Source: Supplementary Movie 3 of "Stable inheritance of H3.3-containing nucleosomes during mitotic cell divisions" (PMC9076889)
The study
The authors fuse a SNAP tag to the endogenous histones H3.1 or H3.3 in mouse embryonic stem cells, label the tagged histone with a fluorescent dye, film single cells through the cell cycle, and compare wild-type cells with mutants of proteins suspected of handling old histones during DNA replication.

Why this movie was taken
It is the wild-type control for a set of H3.1 movies that also includes Pole4 knockout, Mcm2-2A and double mutant cells. Cells carry H3.1-SNAP and were given the dye TMR (red) for 30 min, washed, and cultured for at least 4 h more before filming, so red marks H3.1 already present at labelling; H3.1 made later is not labelled. Single panel, spinning-disk microscope; each frame is a maximum projection of a z-series (3 µm steps, 21 µm depth). Frames were taken every 20 min in sessions of 16 h; the file has 40 frames and no printed clock. Scale bar 10 µm.

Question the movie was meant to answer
What happens to the amount and distribution of the labelled H3.1 in a wild-type cell over the time filmed?

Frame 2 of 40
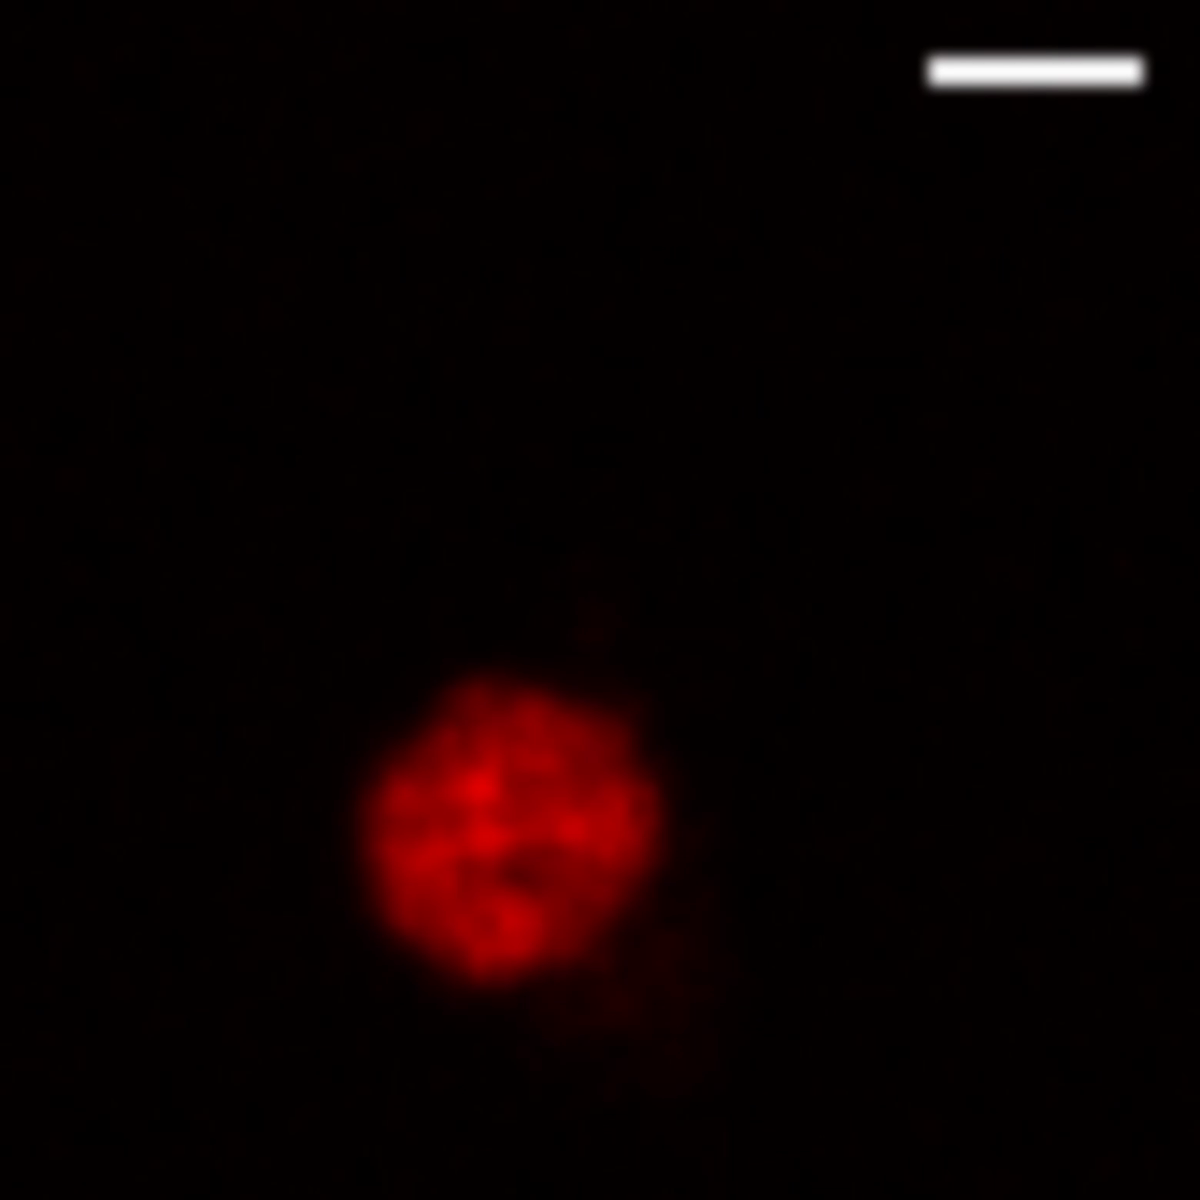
This mouse embryonic stem cell has probably just left mitosis and is in early G1, with its labelled H3.1 spread through decondensed chromatin in a single rounded nucleus about 14 µm across. Twenty minutes earlier, what is probably the same chromatin was a much brighter, compact body about 13 by 9 µm, cut by the field edge beside a second labelled body that may be its sister; the pool has since spread as the nucleus re-expanded and the cell moved about 16 µm. H3.1 pairs with H4 in nucleosomes and is known to be deposited mainly during S phase, when the chaperone CAF-1 places new copies behind the replication fork. The fork also dislodges old H3–H4, which must be handed back to the daughter strands. In other work, MCM2 favours transfer to the lagging strand and POLE3/POLE4 to the leading strand [PMC10484787].

TMR bound covalently to the SNAP tag marks a closed pool of parental H3.1, so its signal can be followed as unlabelled H3.1 is added around it. If recycling is efficient, the total should hold through the coming S phase and then be shared between daughters at mitosis; a drop before division would suggest eviction or turnover, or bleaching.

The pool is now unevenly packed: brighter patches are probably dense chromatin, including clustered pericentromeric heterochromatin, and the darker pocket is probably a nucleolus, which is poor in nucleosomes. Very little signal lies outside the nucleus, as expected for chromatin-bound histone.

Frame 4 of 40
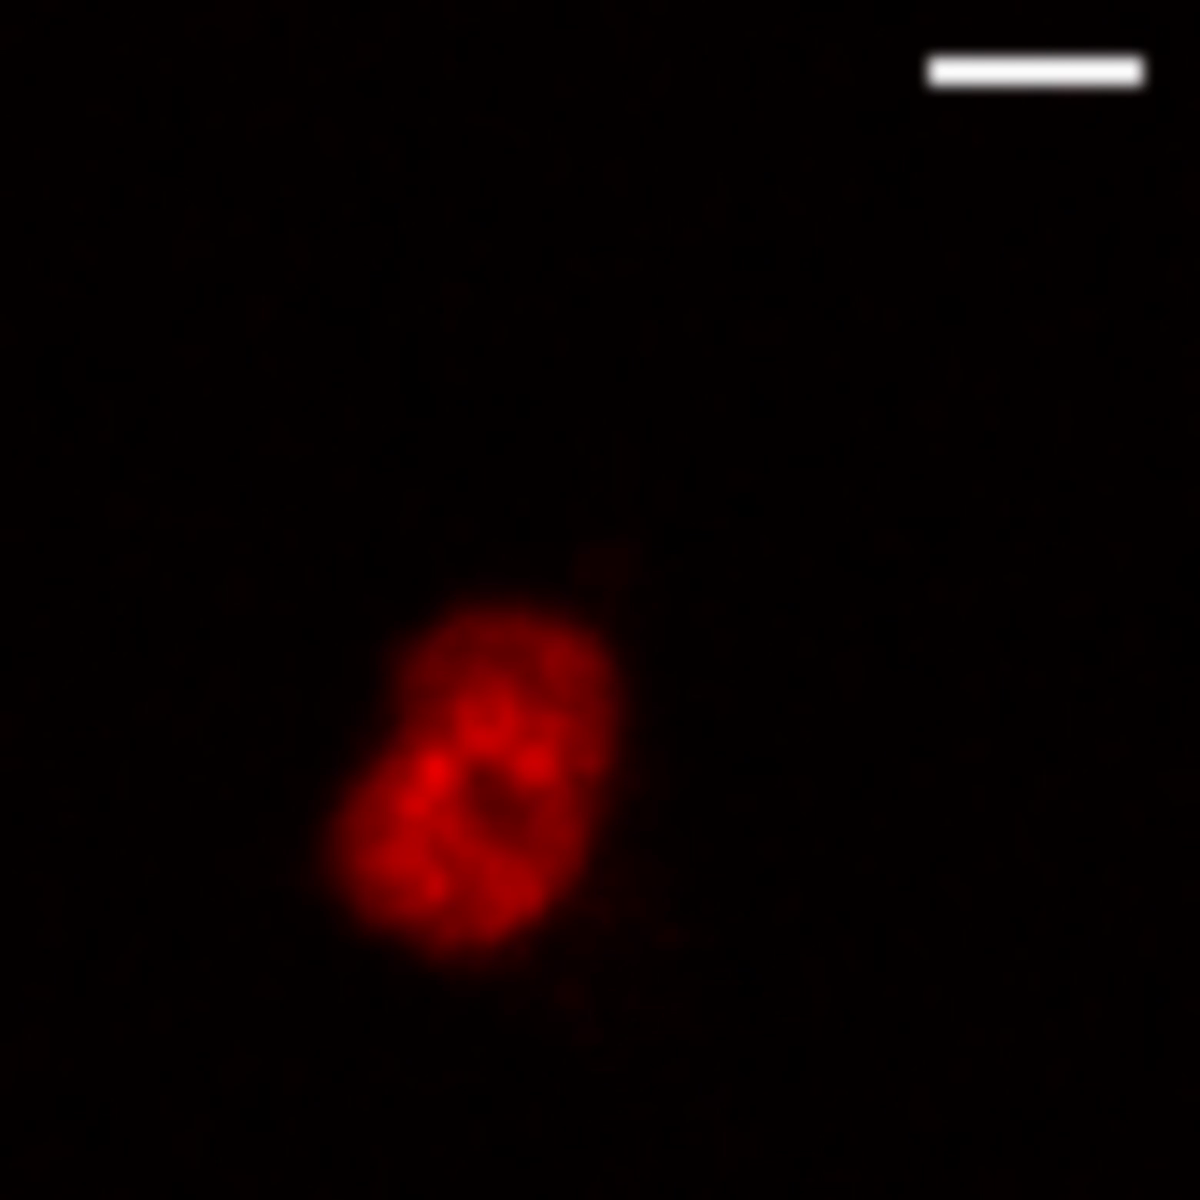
The cell is still in interphase, and over these 40 minutes its nucleus has been reshaped while keeping its labelled H3.1. The nucleus went from round to oval and then to a bean shape about 16 µm long, with a shallow indentation on one flank. This is not division: chromatin stays decondensed, no chromosomes have formed, and both lobes belong to one continuous nucleus. Embryonic stem cell nuclei are known to be soft, with little lamin A/C, so cytoskeletal pulling or pressure from unlabelled neighbours probably deformed it; a rotating, flattened nucleus could add to the effect.

The dark pocket persists and is now clearer, bordered by bright H3.1 patches. That supports a nucleolus with heterochromatin gathered around it, as is common in mouse cells. Patches change position and shape, probably through nuclear turning and deformation rather than histone exchange. Overall brightness shows no obvious drop, so there is no sign yet of parental H3.1 loss, but S phase cannot be identified from this.

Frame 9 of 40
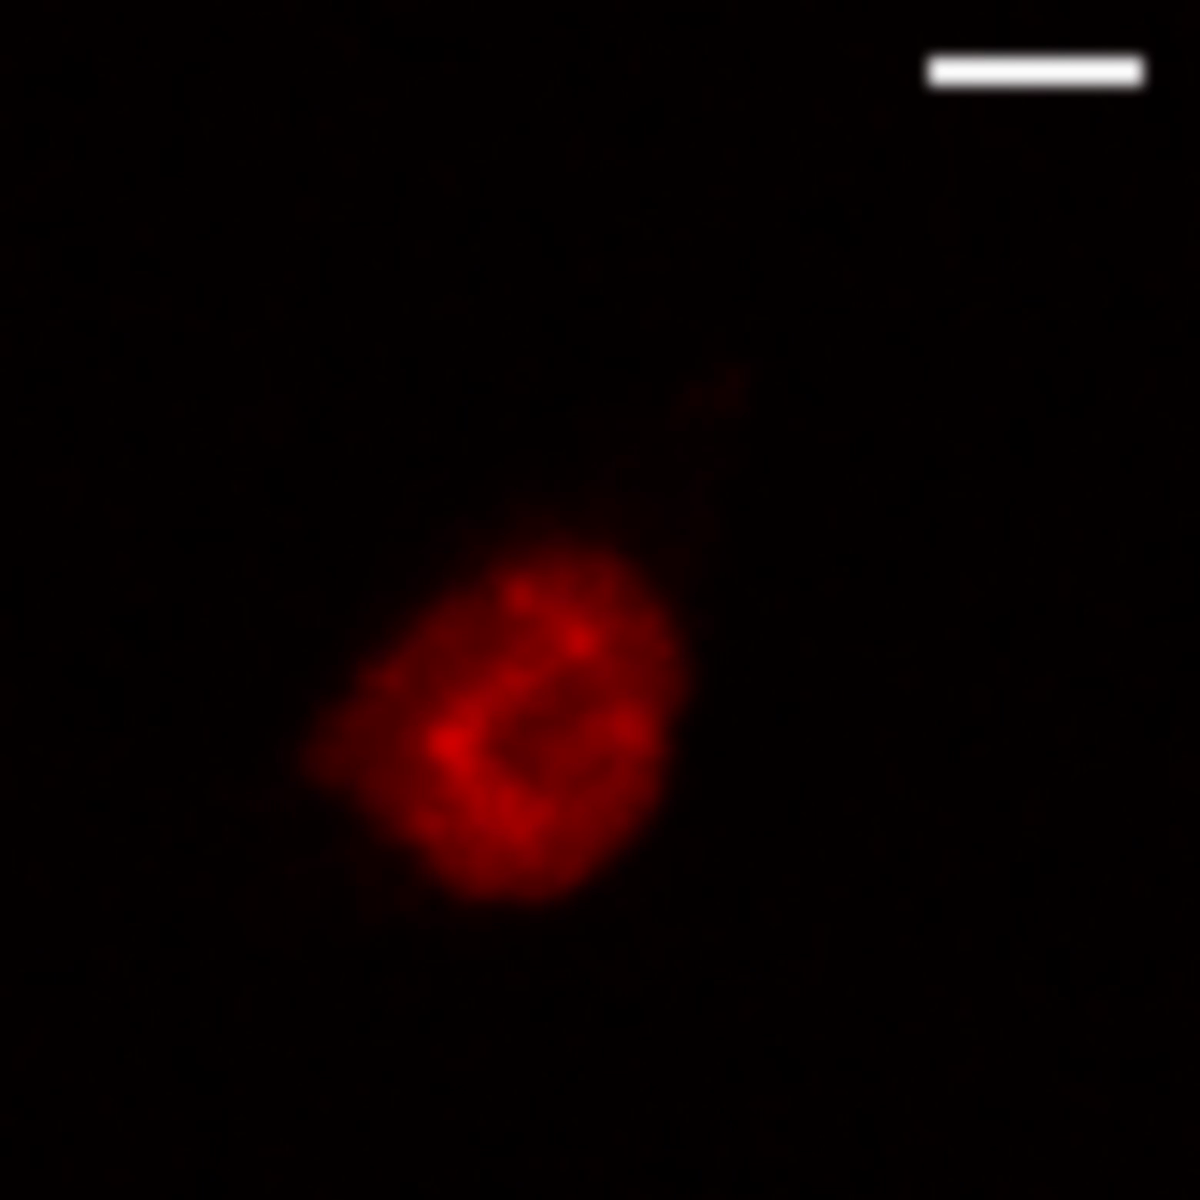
The cell stays in interphase while its soft nucleus is remodelled as the cell moves. The indentation relaxed within 20–40 minutes, confirming a passing deformation; the nucleus then broadened and, in the last 20 minutes, shifted about 5 µm. Its tapered end trails opposite a faint haze extending ahead of it, probably cytoplasm in a cell protrusion, so cytoskeletal pulling is a likely cause. The haze could be residual dye, autofluorescence or a little unincorporated H3.1-SNAP.

The nucleolar pocket has widened to roughly 5 µm, with parental H3.1 still concentrated along its rim. Nucleolar growth or fusion could explain this, but so could flattening or turning of the nucleus.

Labelled H3.1 is dimmer per unit area only because the nucleus has spread: its projected area grew by about a fifth while the signal summed over the nucleus stayed within 1% of its value at one hour. The same parental pool is therefore being thinned over a larger, flatter or growing nucleus, as expected after mitosis, with no measurable loss or bleaching so far. A maximum projection is not a true volume total, so this is strong but not perfect evidence.

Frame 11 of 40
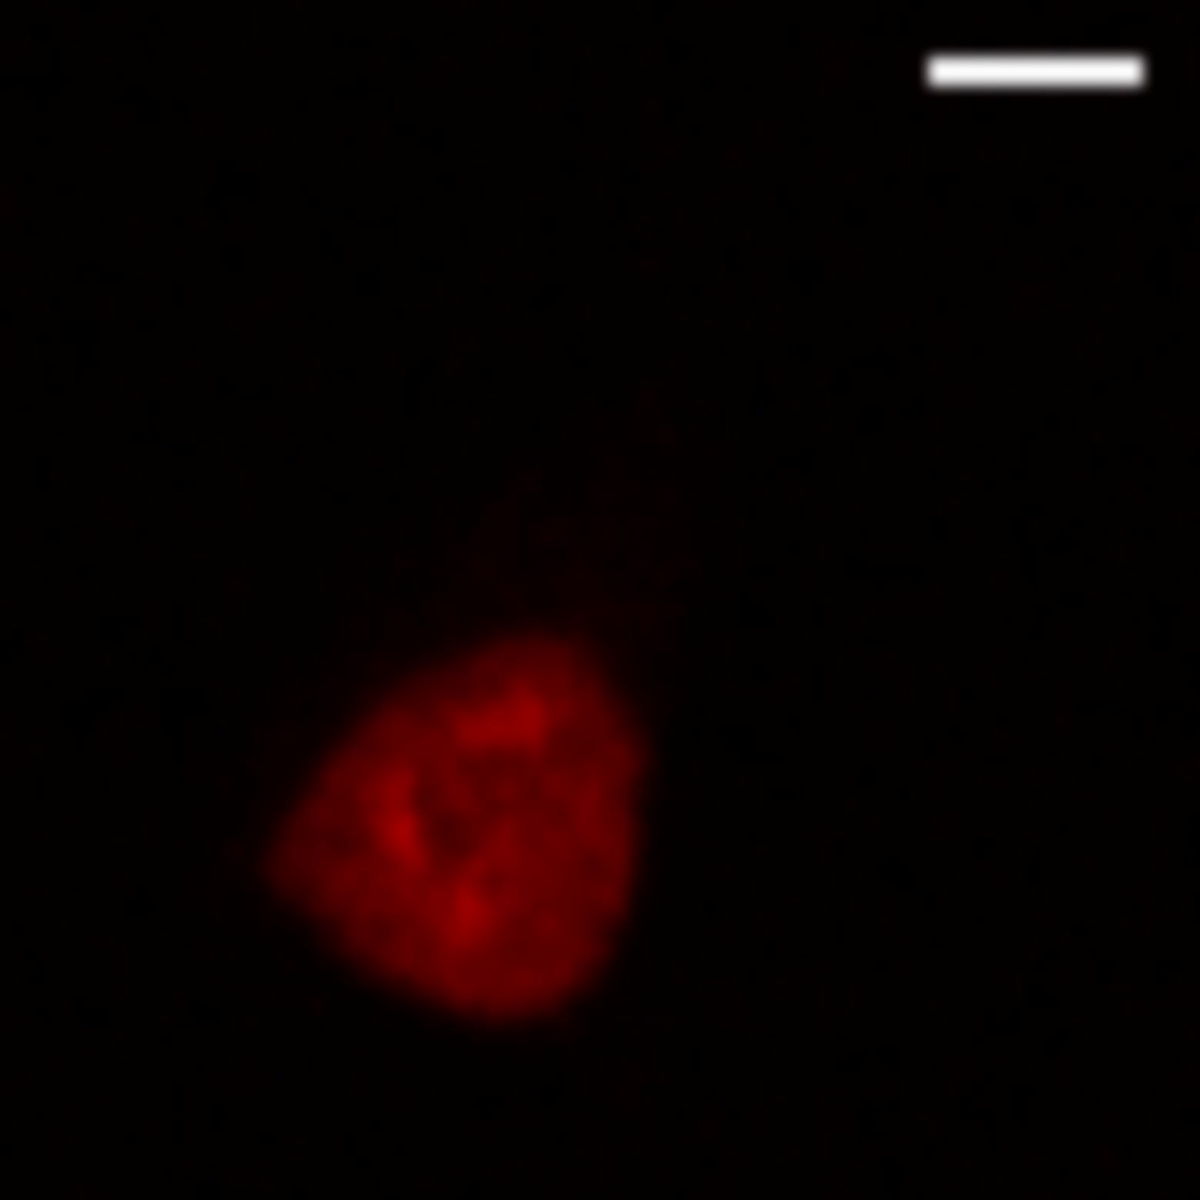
The cell remains in interphase, and its nucleus is still being moved and reshaped with the parental H3.1 inside it. It slipped back about 2 µm in the first 20 minutes, then shifted nearly 4 µm and became a rounded triangle. This shift is away from the faint haze, so the haze is better read as cytoplasm behind the nucleus than as a leading protrusion. Cytoskeletal forces probably drive this, although nuclear movement within the cell cannot be told from whole-cell migration.

The nucleolar pocket has narrowed again, which favours turning or deformation over lasting nucleolar growth. The dense H3.1 patch on its rim persists, while smaller foci have given way to a broader patch; chromatin clusters may have merged or simply overlap in this projection.

Labelled H3.1 again dims per unit area, by about a tenth, but the projected nucleus grew by about the same fraction and the summed signal did not change. Spreading therefore accounts for the dimming, and the parental pool is being held. Nothing identifies S phase.

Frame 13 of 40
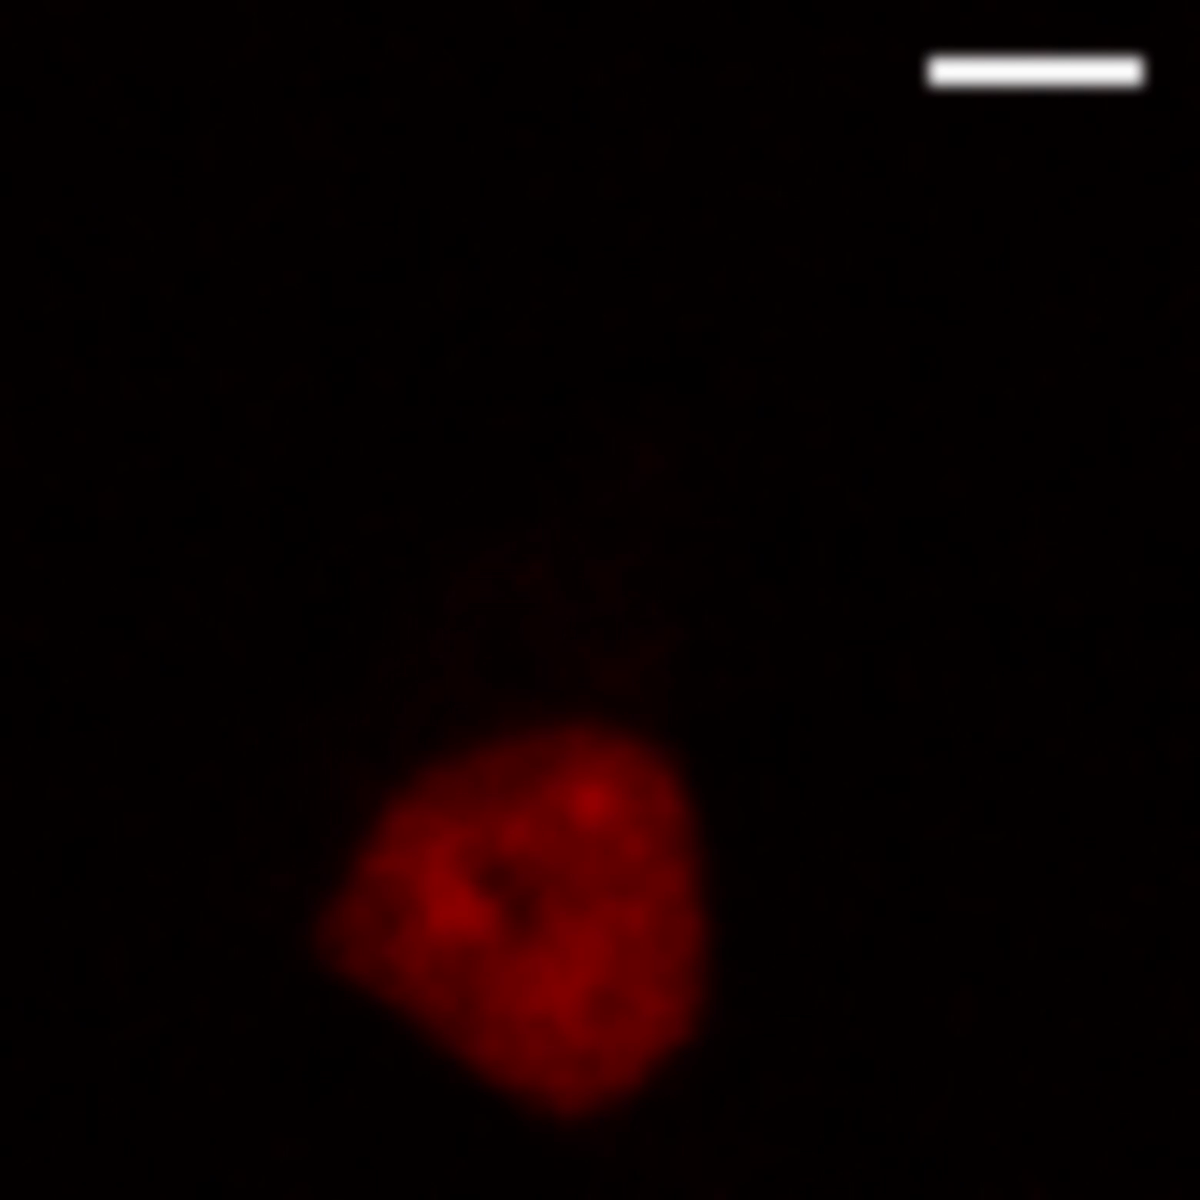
The cell is still in interphase four hours into the movie, and it carries its parental H3.1 along as the nucleus keeps moving in bursts. The nucleus narrowed and moved little in the first 20 minutes, then shifted about 4 µm and regained its roughly triangular outline, near 18 µm across. The far end of the faint cytoplasmic haze moved only about 1 µm while the near edge of the nucleus receded by nearly 5 µm, so the nucleus is probably sliding inside a longer cell body rather than being carried by whole-cell migration.

The nucleolar pocket became indistinct and then reappeared, while the dense H3.1 patch beside it sharpened and broadened again. Such reversible changes fit heterochromatin turning and overlapping in projection better than histone exchange.

The summed H3.1 signal is unchanged to within about 1% over these 40 minutes, and brightness per unit area rose and fell as the nucleus narrowed and widened. The old pool is being held. Replication could be under way, but this marker cannot show it.

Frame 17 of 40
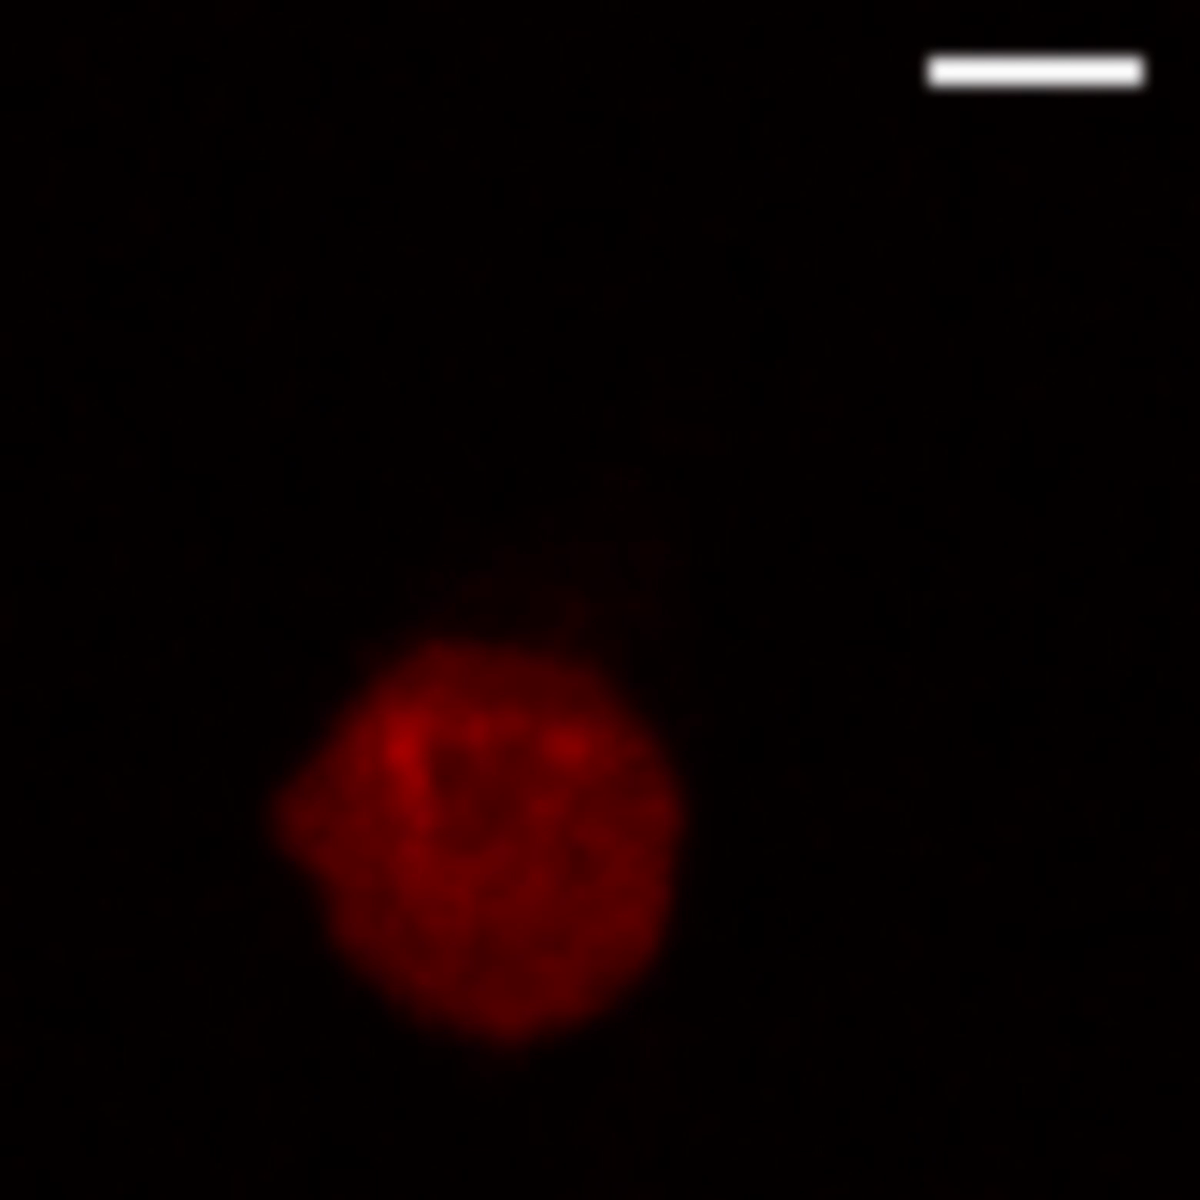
The cell is still in interphase, and its nucleus has rounded up and partly reversed its earlier displacement. It first drew out a blunt beak on one flank. Over the next 20 minutes the beak shortened and the nucleus moved 4–5 µm toward the cytoplasmic haze, then changed little. The haze's far end stayed roughly in place, so the nucleus probably slid within the cell. The remaining point suggests a local cytoskeletal pull.

Parental H3.1 kept a bright, elongated patch along one edge of the nucleolar pocket, though its shape kept changing. This fits a durable heterochromatin border seen from shifting angles.

The nucleus is now nearly 19 µm across, against 14 µm at the start, and slightly dimmer per unit area. The summed signal has not fallen (it stays within about 3%), so growth or flattening is spreading a constant labelled pool, and neither bleaching nor loss is needed to explain the dimming. A maximum projection keeps only the brightest plane, so the sum is a proxy for total H3.1 rather than an exact count.

